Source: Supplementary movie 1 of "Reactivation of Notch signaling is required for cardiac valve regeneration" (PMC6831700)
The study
The authors use an inducible genetic system to kill heart valve cells in zebrafish. Gal4 driver lines express nitroreductase fused to mCherry in valve cells, and adding metronidazole to the water kills those cells. They then follow heart function and the valve region in larvae and adults.

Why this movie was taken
It is the undamaged control for the blood flow measurements. It is a single-panel, brightfield, high-speed recording of the beating heart of a living embryo at 4 days post fertilization. There is no fluorescent marker; moving blood cells show the flow. The supplement calls the fish wild-type; the matching figure legend describes the control as a DMSO-treated embryo of the gSAIzGFFD703A/UAS-E1b:NfsB-mCherry line. Flow was scored at the atrioventricular canal, between the atrium and ventricle, as forward, null (no flow) or reverse. Printed words such as "forward fraction" and "null fraction" label the flow phase. Many frames are repeats; frame rate, clock and scale are not given.

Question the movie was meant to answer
In an undamaged heart, how does blood move through the atrioventricular canal during each heartbeat?

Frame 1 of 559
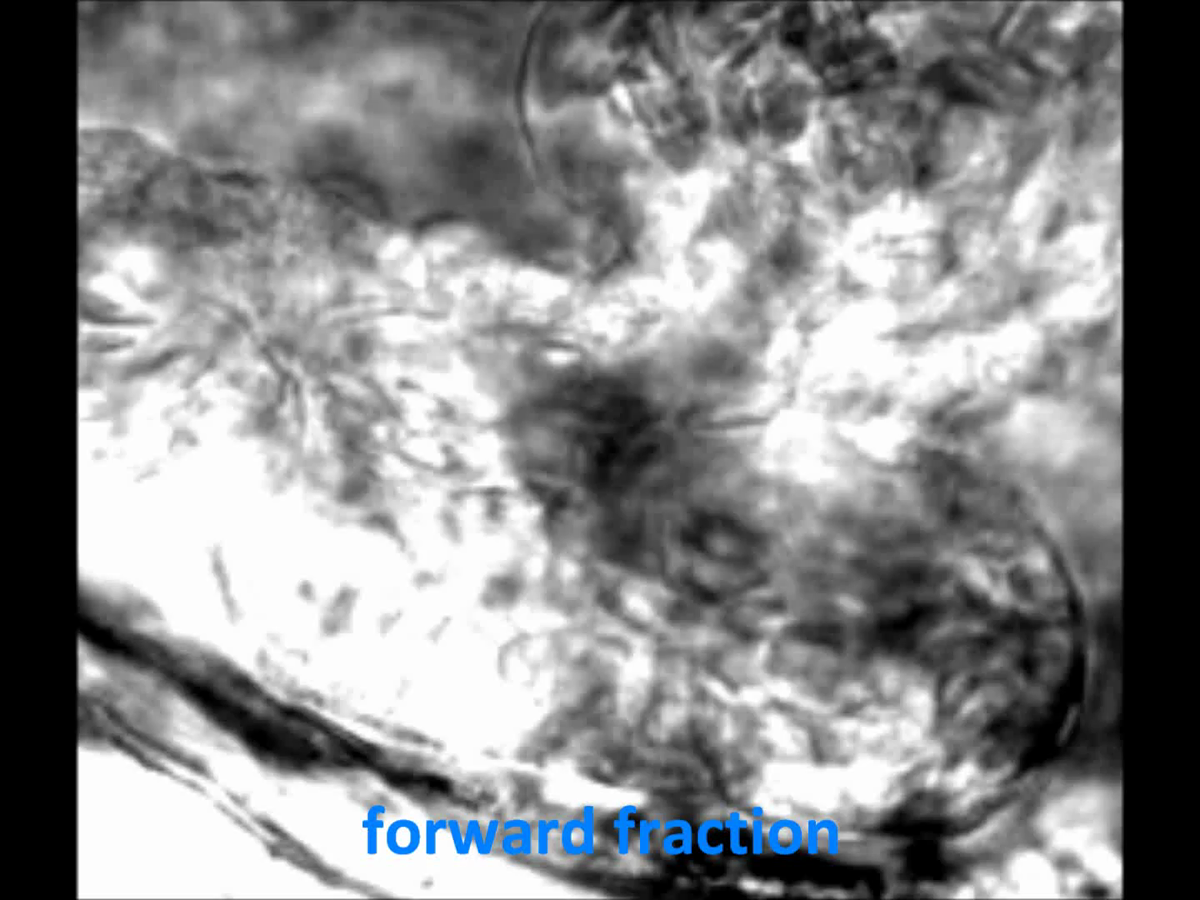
This is the two-chambered heart of a living 4-day zebrafish, in which the atrium passes blood through the narrow atrioventricular canal to the ventricle, which then ejects it into the outflow tract. From other work, contraction spreads from atrium to ventricle with a delay at the canal, so atrial emptying fills a relaxed ventricle. At this age the endocardial cells lining the canal are remodelling into valve leaflets, which should meet as ventricular pressure rises and block backflow. Nitroreductase would make metronidazole toxic to valve cells, but this control received no ablating drug, so its valve should be intact. The recording tests how completely such a valve keeps flow one-way through each beat.

The heart is now in the phase scored as forward, when the atrium should be pushing blood into the ventricle. A smoothly curved wall, probably myocardium, bounds a rounded chamber densely textured with what are probably blood cells, consistent with a chamber holding blood. Without fluorescence, contrast comes from cells and tissue edges, and overlying tissue makes the chamber identities and leaflets uncertain here. A single frame cannot show direction, so forward flow rests on the printed label until blood cells can be followed across the canal.

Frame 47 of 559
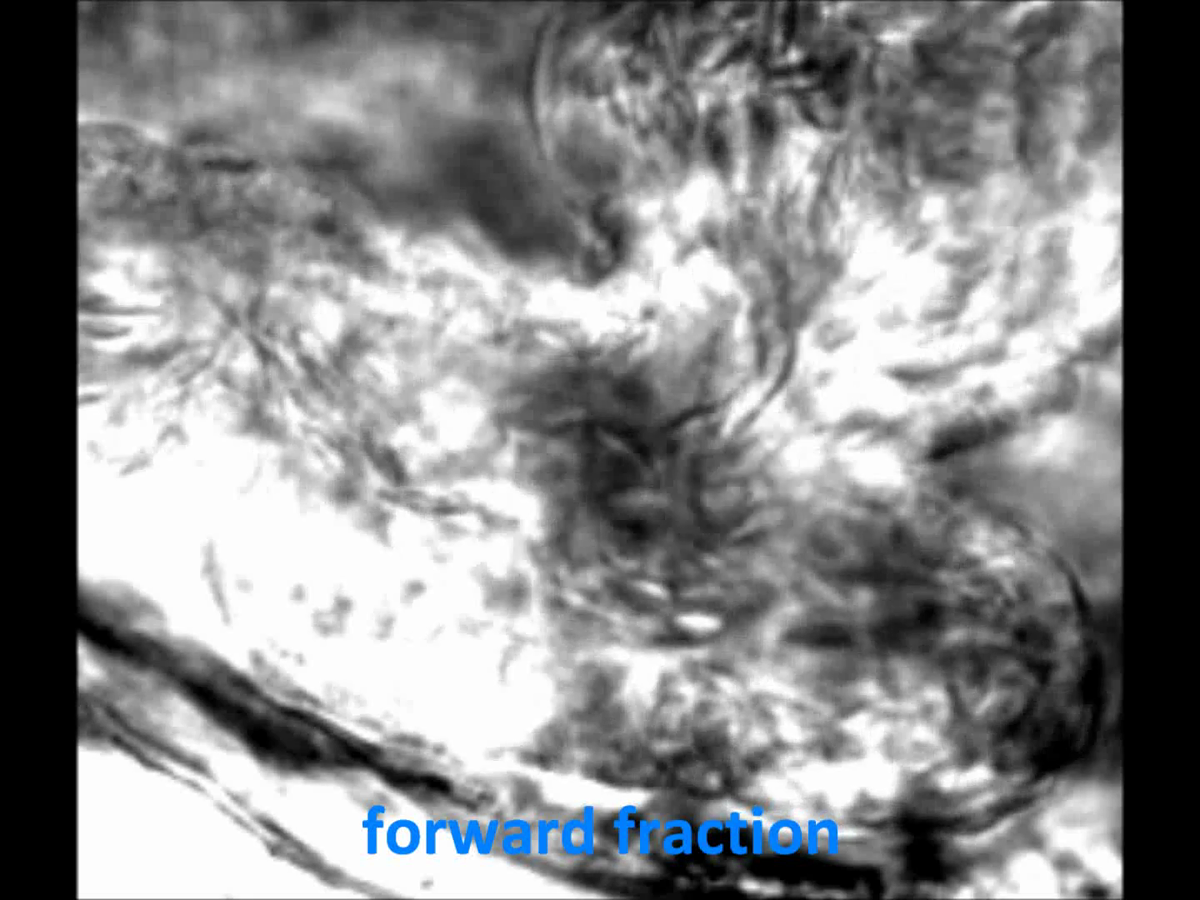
Blood is now moving from the atrium through the atrioventricular canal into a relaxed ventricle. Cells that were loosely packed and rounded in the upper chamber become drawn into a narrow, aligned column that converges on the canal and reaches toward the rounded lower chamber. Followed from one image to the next, the cells at the canal mouth shift steadily toward the lower chamber, faster in the second half of the interval. This is direct evidence of forward flow, which the streaks alone would not give, and it identifies the upper chamber as the atrium.

The walls suggest what drives it. The visible atrial wall has hardly moved inward, while the ventricle's outer wall moves outward several times as far. Early filling may therefore owe as much to the ventricle relaxing and drawing blood in as to the start of atrial contraction, although most of the atrium lies outside the view. The leaflets, probably pushed apart by this stream, still cannot be resolved with confidence.

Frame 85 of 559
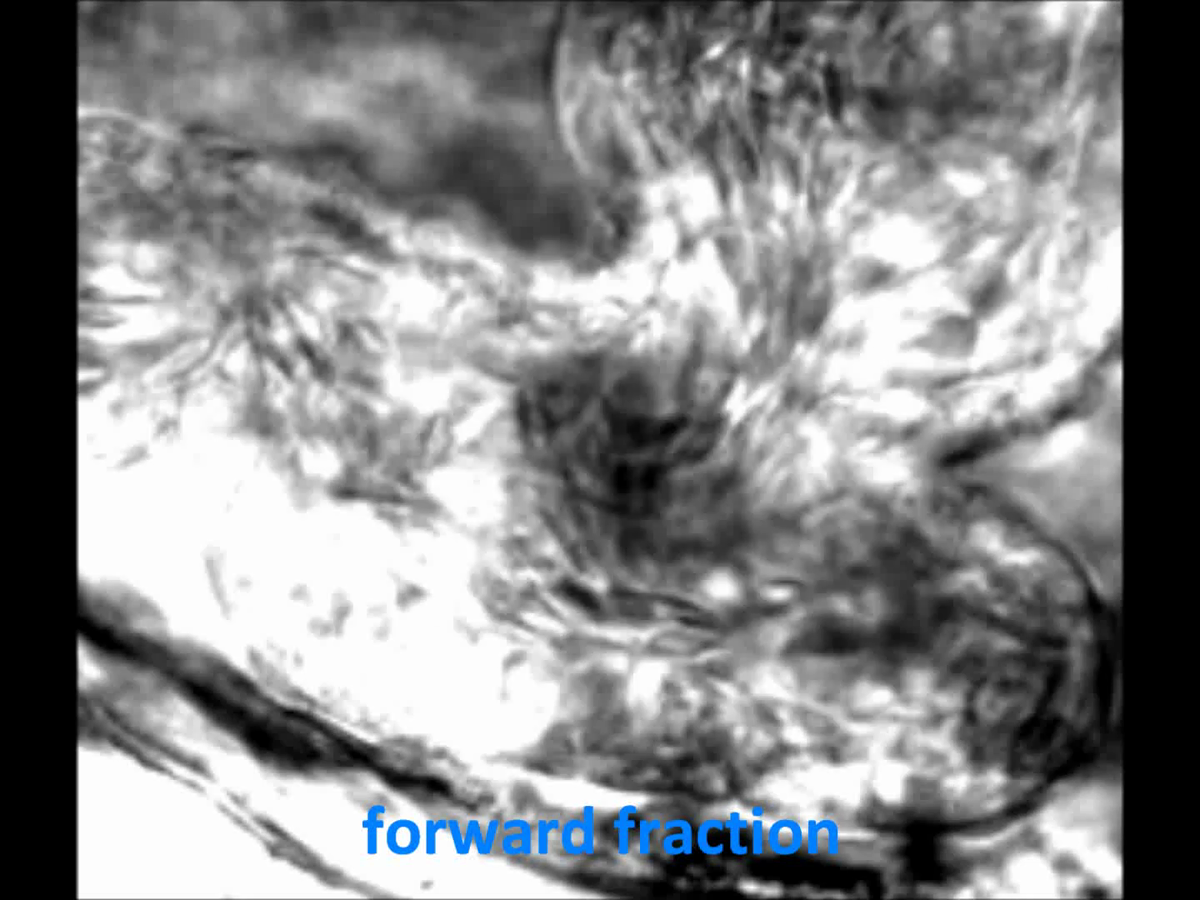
The atrium is now clearly contracting and the ventricle still filling, so the valve remains open and forward flow continues. The atrial wall beside the canal has moved several times further inward than in the previous interval, mostly late, while the ventricle's outer wall bulges into a fuller curve. Cells at the canal mouth keep shifting toward the ventricle, slightly faster than before, until motion blur makes them hard to follow. Opposite volume changes and cell movement therefore agree on forward flow.

Blood cells deep in the atrium now align and fan in toward the canal, where earlier mainly the cells near its mouth did. This suggests that contraction is drawing on more of the atrial volume, and gaps between cells on the atrium's far side fit emptying. Beyond the canal, streaked cells spread along the ventricle's inner side, probably incoming blood turning within the relaxed chamber. No flow reversal or leaflet closure is visible, and the leaflets themselves remain unresolved.

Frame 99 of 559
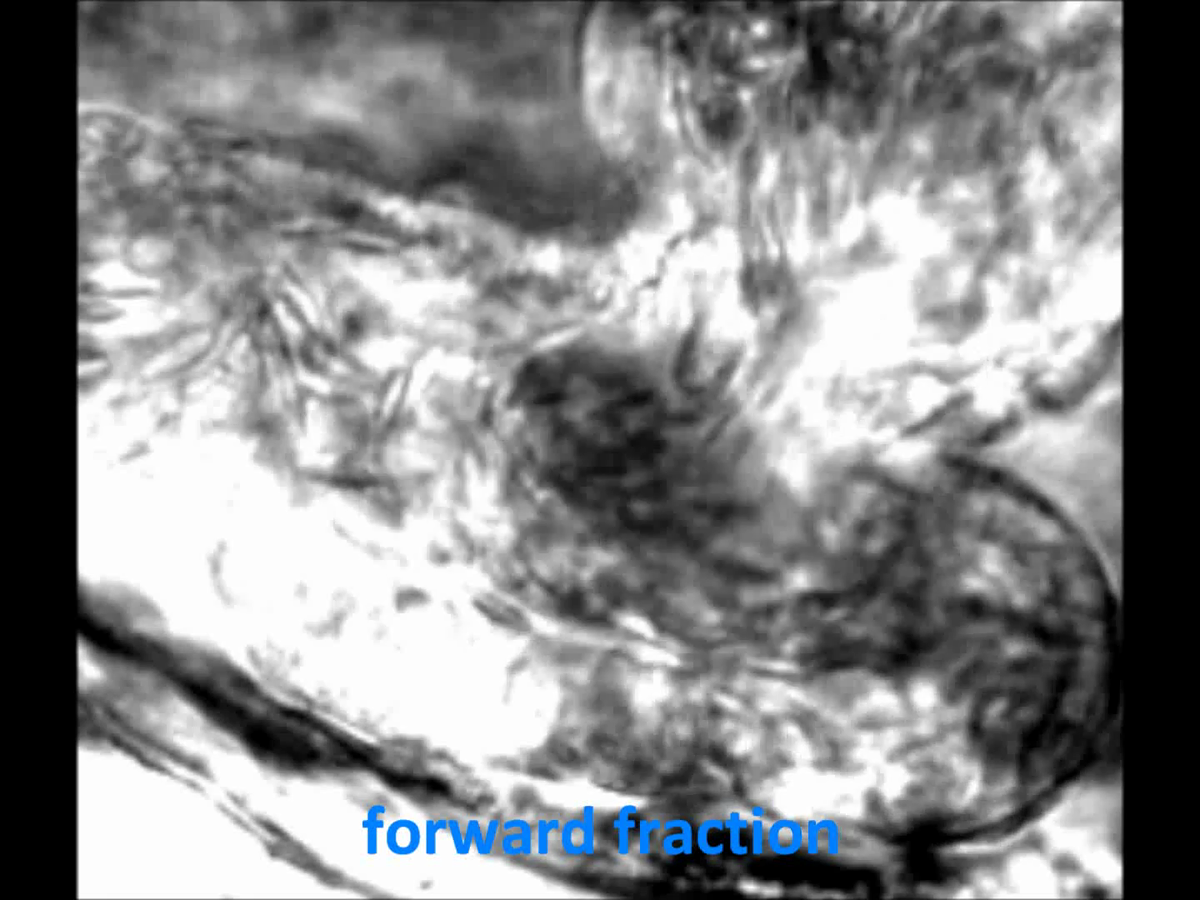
The atrium's contraction accelerates and the ventricle begins to expand rapidly, so forward flow strengthens. The atrial wall now covers in this short interval about as much ground as in the whole of the last one. The column of cells leading to the canal thins to a few strands bordered by cell-poor gaps, probably because faster, plasma-rich blood is streaming through rather than because the atrium is spent. The ventricle's outer wall rounds outward, especially at its shoulder near the canal, and its upper wall rises, as expected of relaxed myocardium stretched by incoming blood.

Just beyond the canal, cells in and around a dense cluster are swept away from the canal toward the ventricle's far half, faster than at any earlier point. They form curved streaks and then blur, which fits rapid flow better than slowing, although overlapping canal tissue may add to the dark cluster. No backward stream is evident, so the valve is probably open; leaflet motion cannot be seen.

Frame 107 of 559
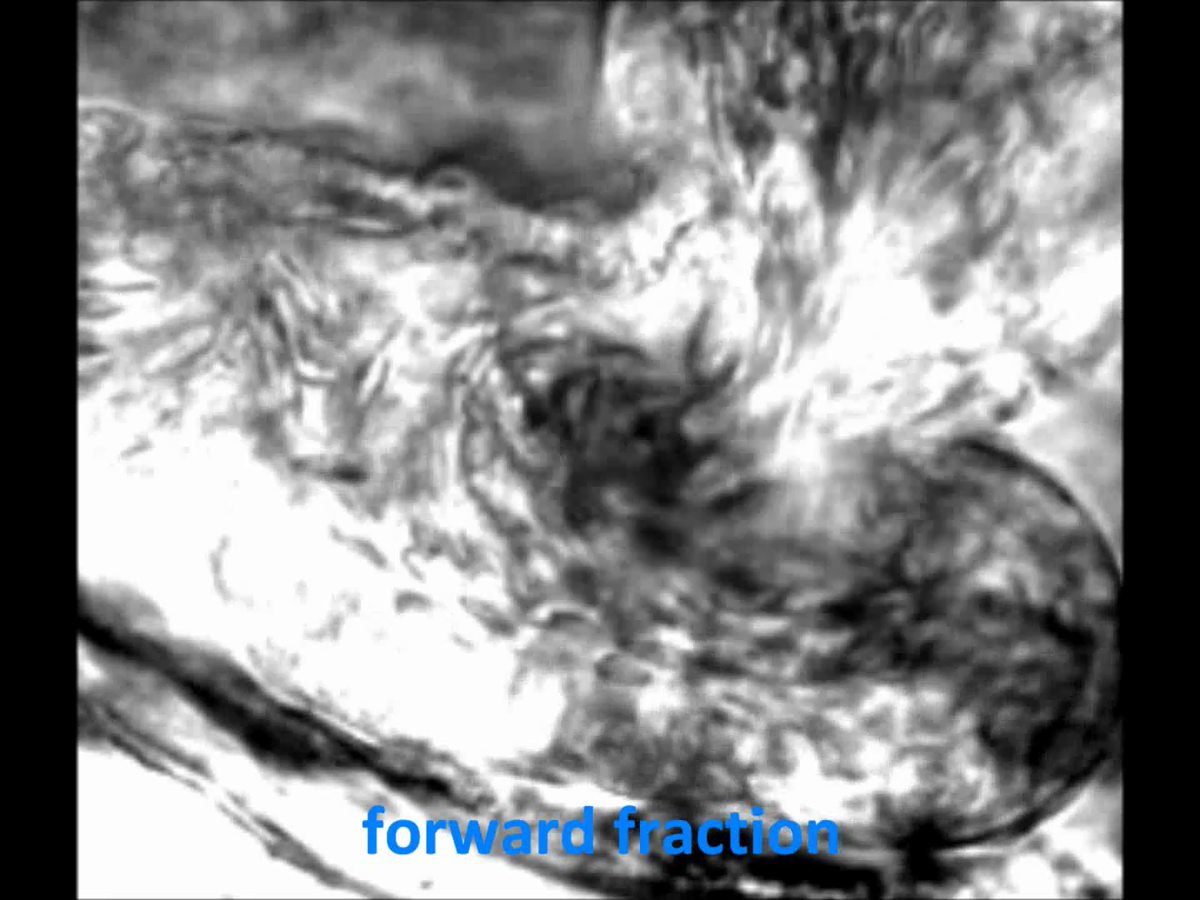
The atrium is contracting at its fastest so far and the ventricle is filling quickly. The atrial wall beside the canal sweeps inward in large steps, and cells on the atrium's far side, which looked blurred and poorly aligned, become drawn into oblique streaks converging on the canal late in the interval. Contraction is therefore probably now drawing on blood from the far side too. The ventricle yields in return: its upper wall rises and its shoulder beside the canal and outer wall bulge further.

Just beyond the canal, the dense cluster becomes more broken up, while a cell-poor streak extends from the canal mouth into the ventricle. The inflow probably carries more plasma and fewer cells here, displacing and mixing the blood that entered earlier, although a shift of overlying tissue could contribute. Cells now move so far between images that individual ones cannot be matched across the canal, but streaks run continuously through it with no sign of backflow. That is consistent with an open valve, whose leaflets stay unresolved.

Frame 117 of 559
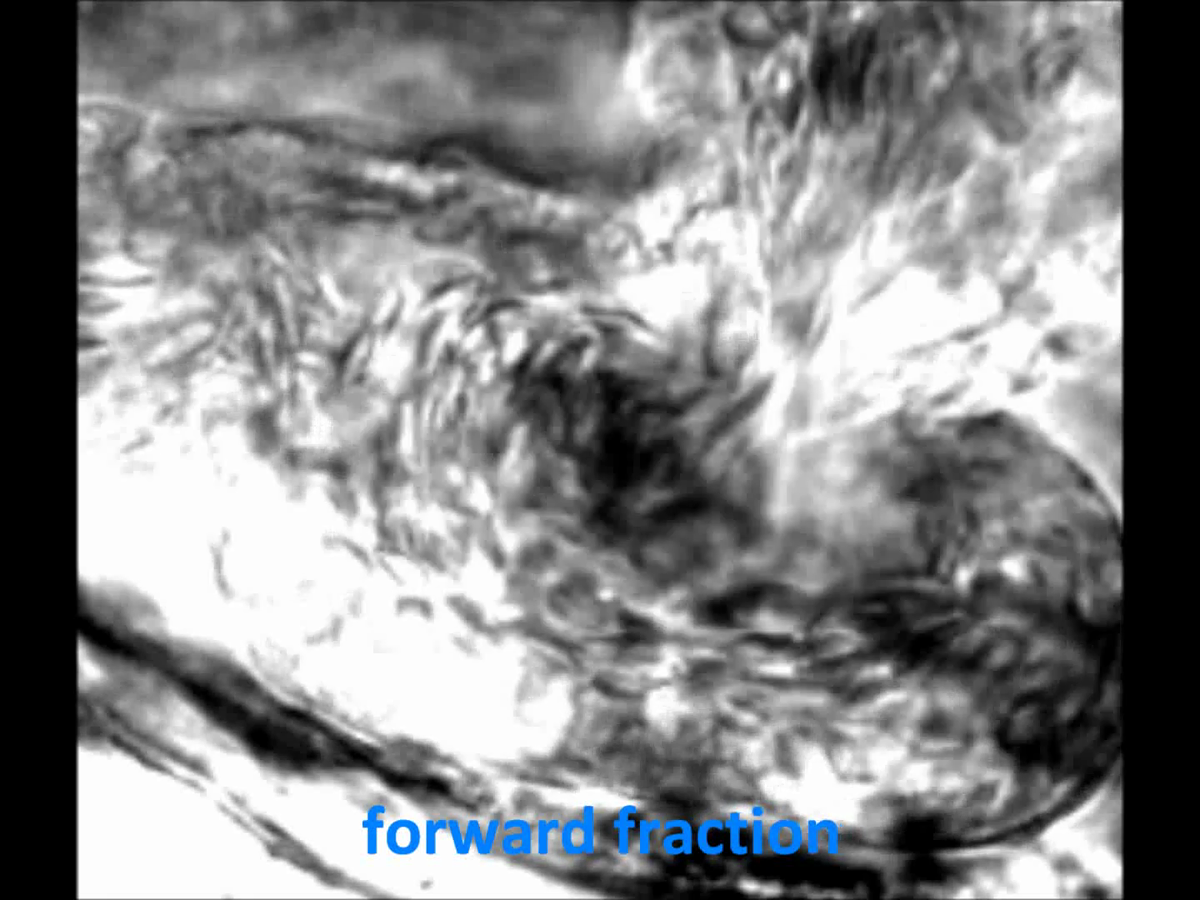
The atrium is still contracting strongly and filling the ventricle, although fewer cells remain in the stream. Its wall beside the canal moves inward almost as fast as before, while the column entering the canal narrows from a broad convergence to a few thin strands. The ventricle's upper wall, shoulder and outer wall are pushed further out, so its relaxed myocardium is still yielding to incoming blood.

Inside the ventricle, the cell-poor streak at the canal mouth widens into a patch, probably plasma-rich inflow pushing denser blood aside. The inflow appears to split there: cells on one side are displaced into the canal-side shoulder, while those around the dense cluster move away from the canal and toward the upper wall of the far half. Cells around the cluster line up into a sharper arc, which fits inflow turning resident blood, but no return limb toward the canal is evident, so a closed swirl is not shown. The cluster persists and becomes an oblique band.

A thin bright edge appears at the canal mouth late on. It could be leaflet or canal-wall tissue, but it does not demonstrate closure, and no backward stream is evident.

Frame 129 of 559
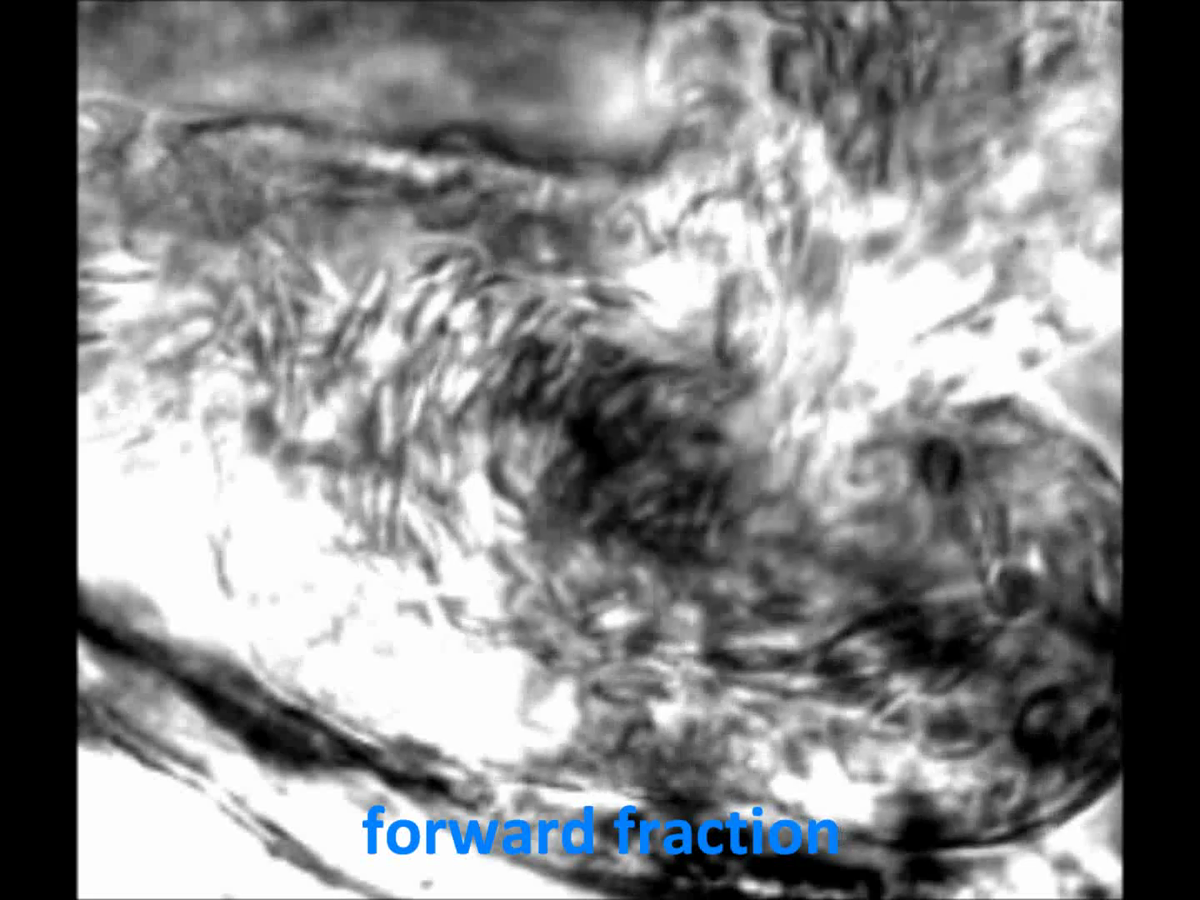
The atrium is still pushing blood through the canal at an undiminished rate, and the ventricle keeps expanding. The atrial wall beside the canal moves inward about as fast as in the previous interval, while the ventricle's upper wall and shoulder rise. Streaks in the stream remain blurred, so filling is not yet ending.

Within the shoulder, blurred texture gives way to distinct rounded outlines, including one dark body that shifts only slightly while nearby blood streams past. It moves with the shoulder, so it is more likely a trabecula or other wall-attached tissue coming into focus than a blood cell slowing down, though a lodged cell is possible.

At the canal mouth, the thin bright edge curls, becomes a brief radiating pattern, then breaks up as cells occupy the cell-poor patch. It was therefore more likely a transient boundary of plasma-rich inflow than fixed canal wall, though a moving leaflet remains possible. A small curl of cells between canal and shoulder suggests incoming blood rolling into the shoulder and mixing. The dense cluster persists as a more compact mass, and neither valve closure nor backflow is visible.

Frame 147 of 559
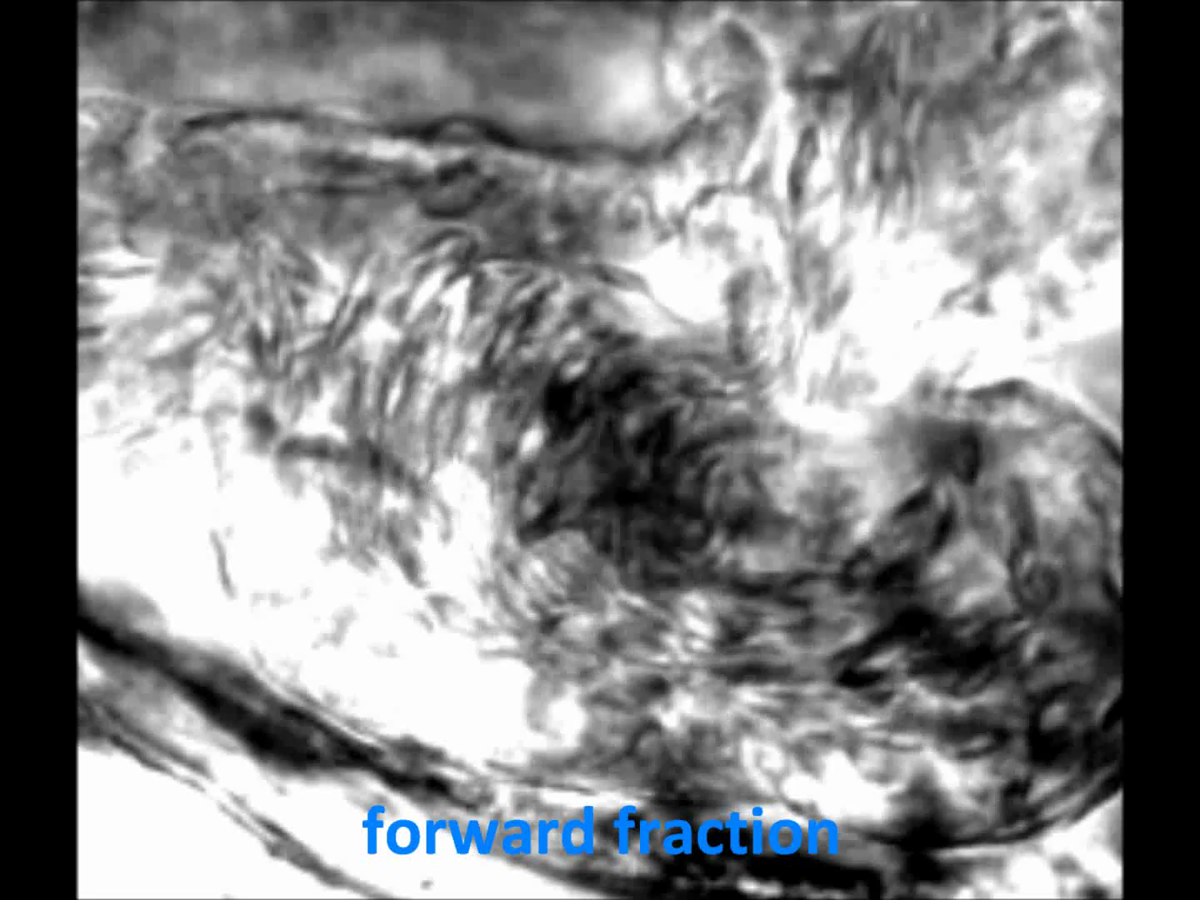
The atrium approaches the end of its contraction, and a last strong stream of cells crosses the canal before the flow turns cell-poor. Midway through the interval, long streaks run unbroken from the atrium past the canal into the ventricle. A clear patch then replaces them at the canal mouth, and only a few aligned cells remain upstream, probably because plasma-rich blood follows them. The atrial wall beside the canal still advances at first but has almost stopped by the end, and the rise of the ventricle's upper wall and shoulder slows in step, so the volume transferred is falling.

Inside the ventricle, cells on the canal-facing side of the dense cluster arrange into nested arcs. Cells near the canal move down past the cluster and those beyond it move toward the far half, so inflow is turning around the cluster, although no return toward the canal completes a swirl. Near the shoulder, other cells become drawn into oblique bands, while the dark rounded body stays fixed to the shoulder, as wall-attached tissue would.

A small finger-like projection stays at the canal margin while cells pass it. It may be leaflet or canal-wall tissue, but it does not swing across the opening, and no backflow is visible.

